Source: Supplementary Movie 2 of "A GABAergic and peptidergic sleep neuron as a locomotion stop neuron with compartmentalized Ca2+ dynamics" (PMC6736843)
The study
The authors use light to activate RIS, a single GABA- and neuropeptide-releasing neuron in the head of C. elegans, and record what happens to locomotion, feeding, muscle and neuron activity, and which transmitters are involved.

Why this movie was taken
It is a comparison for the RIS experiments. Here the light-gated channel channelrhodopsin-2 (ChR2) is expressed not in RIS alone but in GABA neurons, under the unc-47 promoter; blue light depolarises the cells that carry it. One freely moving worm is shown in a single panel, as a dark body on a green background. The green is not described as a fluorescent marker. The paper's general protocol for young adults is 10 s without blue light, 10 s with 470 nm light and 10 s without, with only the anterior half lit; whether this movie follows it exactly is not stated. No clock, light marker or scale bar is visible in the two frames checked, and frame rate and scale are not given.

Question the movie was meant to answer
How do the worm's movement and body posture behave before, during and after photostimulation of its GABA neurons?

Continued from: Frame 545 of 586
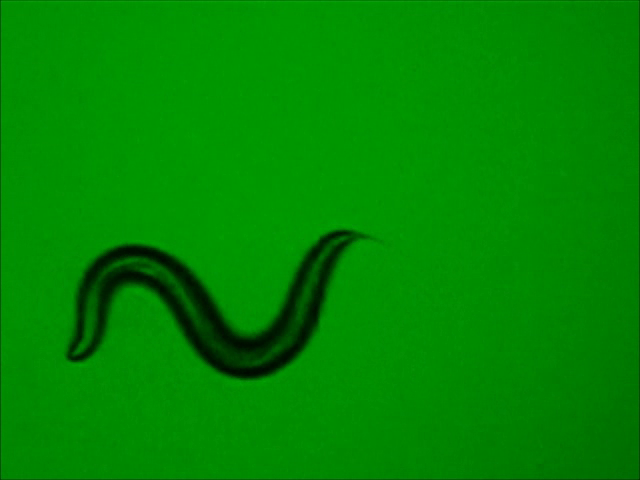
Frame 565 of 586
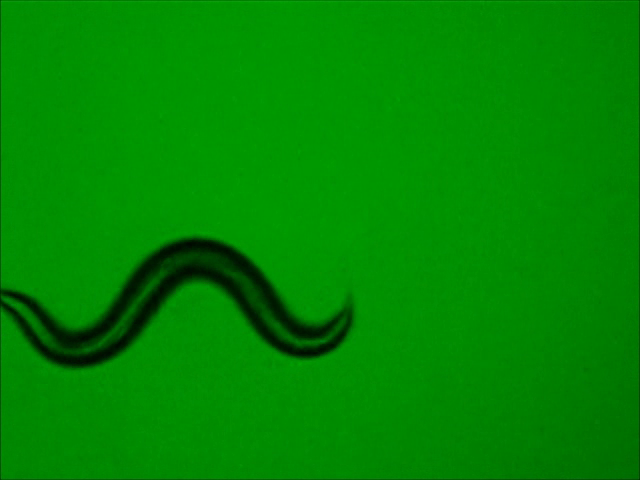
The worm's head completes the reversal that the previous note left open, so that outward nose turn was the start of a true swing rather than foraging alone. The head straightens, curls to the other side and deepens into a hook, probably as SMD and RMD neurons switch drive between opposing head muscles. The hook then opens abruptly and its tip turns outward again only about 20 frames after the swing began. This could be an early reversal or a nose movement; the tip has reached the field edge and cannot be followed further.

Behind it, the new bend becomes the neck curve, the anterior bend reaches midbody and the posterior bend tightens into the tail, whose tip swings round. B-type drive therefore still carries the wave to the end of the body, at least as fast as before light and with deeper bends. Deep bends fit raised excitation relative to GABA inhibition after stimulation, but they were already deep late under light. One short half-cycle adds little, since ordinary variation fits too.

Head and tail both advance, supporting forward crawling, although the bends slip tailward. The longer span mostly reflects the extended head.

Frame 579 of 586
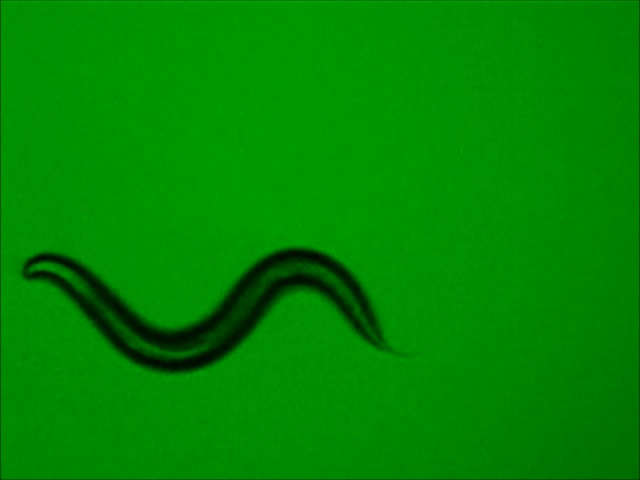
The worm's motor circuit still runs its forward wave as the movie nears its end, and the head now makes a true reversal. The nose's earlier outward turn does not last: the tip swings back and the head holds its previous curl, so that turn was a brief foraging-like movement, not another early reversal. Only in the last few frames does the tip bend outward again and curl to the other side, about 30 frames after the previous swing began. That is slightly longer than the pre-light half-cycle of about 25, so the head rhythm shows no post-inhibitory speeding.

The neck bend settles into the anterior body with its depth kept, the midbody bend moves into the posterior body, and the old posterior bend runs out as the tail tip switches sides. B-type cholinergic neurons are probably still recruiting each segment, with D-type GABA release relaxing mainly the opposite muscle.

Head, tail and bends all shift tailward in the field, so slippage or stage movement hides net progress. The longer span reflects the uncurled tail. Once the head is clear of the field edge, body length is within about 1% of its pre-light value, so the shortening after light has largely passed.

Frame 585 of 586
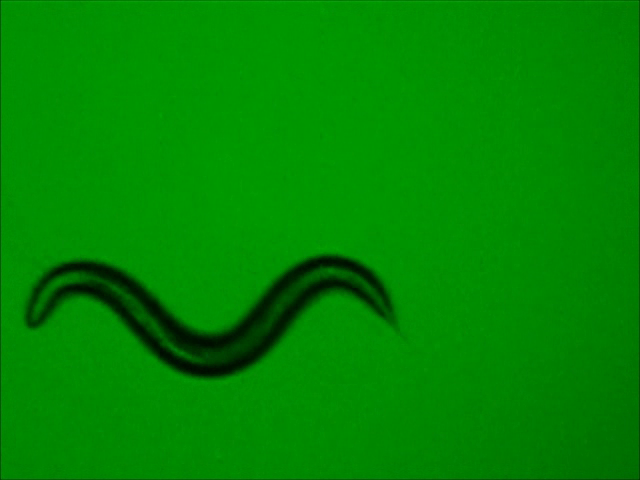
The worm's head reversal is now firmly established: the curl spreads from the nose into a deep head and anterior-neck bend. SMD and RMD neurons probably sustain this contraction while RME neurons limit the swing. Behind it, the bend near midbody keeps its depth as it moves rearward, and the posterior bend shortens into the tail. B-type and D-type neurons therefore probably still alternate contraction and relaxation along the body.

The tail follows slightly while the nose makes little headway and the bends drift tailward, so slippage or stage movement still limits any estimate of propulsion. The slightly shorter span fits the curling head; length along the body is near its pre-light value, so the earlier shortening has largely passed.

Across the movie, GABA-neuron stimulation stopped the body wave and lengthened the body by about 4% almost at once, then flattened the bends while the head kept bending. Wave and body length recovered under light, but crawling stayed slower and irregular. After the light the body shortened briefly by about 4% and the wave regained its full pace with deep bends. Only about 80–100 dark frames follow, roughly a third of the lit period, so slower after-effects cannot be excluded.

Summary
C. elegans crawls by sending alternating bends from head to tail. Cholinergic neurons contract muscle on one side, while D-type GABA neurons relax the other. An opening card says this worm carries ChR2 in GABA neurons and received all-trans-retinal, the cofactor ChR2 needs. Before stimulation (frames 121–195) the wave ran forward, with half-cycles of about 25 frames. "Light ON" appeared at frame 196, and ChR2 probably drove GABA release onto both sides at once. The wave stopped within about five frames and the body lengthened by about 4%, then stayed 2–3% longer. It held its posture through 245. By 303 the bends had flattened, from the front backward, while the head kept moving. A travelling wave returned by 351, as body length fell back to its pre-light value, and reached nearly the whole body by 365, still under light. It then slowed to about half its pre-light pace during a long head turn (about 390–440) and regained only part of it. The label vanished after 485, but a faint brightening that came with the light lasted until about 503, probably the true end of stimulation. The body then shortened by about 4% (by 517), and from about 531 the wave ran at full pace with deep bends; length was near normal by 585. If the light lasted 10 s, the movie runs near 30 frames per second, so recovery began roughly 4–5 s into stimulation.

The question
The movie answers it largely. Before light, the worm crawled forward with alternating body bends. During light, the body wave stopped (by 201), the body lengthened, and the bends flattened in place (303) while the head kept bending. Locomotion then resumed under light (351–481), but with uneven head half-cycles (26–52 frames) and a slower wave, which agrees with the authors' caption of a transient stop followed by uncoordinated locomotion. After light, the body briefly shortened and the wave regained its pre-light pace. Crawling speed is not known, because stage movement or slippage cannot be separated from crawling. In the paper's companion movie, a worm with only RIS stimulated held its bends frozen throughout the light without flattening, which suggests a different kind of stop. One worm of each, without a no-retinal control, cannot show that GABA neurons alone caused these effects.

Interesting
The body wave and body length recovered during continued light (about 305–351). The timing is well supported, the cause is not. Lengthening driven by ChR2 in GABA neurons also declines during light in other worms, but not with the variant ChrimsonSA (PMC9315411), which favours loss of ChR2 drive; GABA or UNC-49 fatigue, or arousal by blue light through LITE-1, remain possible. Patch-clamp of muscle during 10 s of light, and repeats with ChrimsonSA, in lite-1 mutants and without retinal, would separate these.

The head kept bending while the body wave was stalled (221–303). SMD and RMD drive may outweigh RME inhibition, although stimulating RME alone reduces head bending in other work (PMC4854516). I am fairly sure of the behaviour but not of the mechanism. ChR2 in RME or D-type neurons alone, with calcium imaging of head and body muscle, would test it.

The body shortened after light-off (about 505–517), and bends from about 331 on were mostly deeper than before light, by about half after light-off. This could be a rebound: cholinergic drive less opposed by depleted GABA release or desensitised receptors. The shortening is seen in one worm with softening focus, so confidence is moderate, and low for the cause. Measuring length and curvature in many worms, including unc-49 mutants and longer dark recordings, would test it.

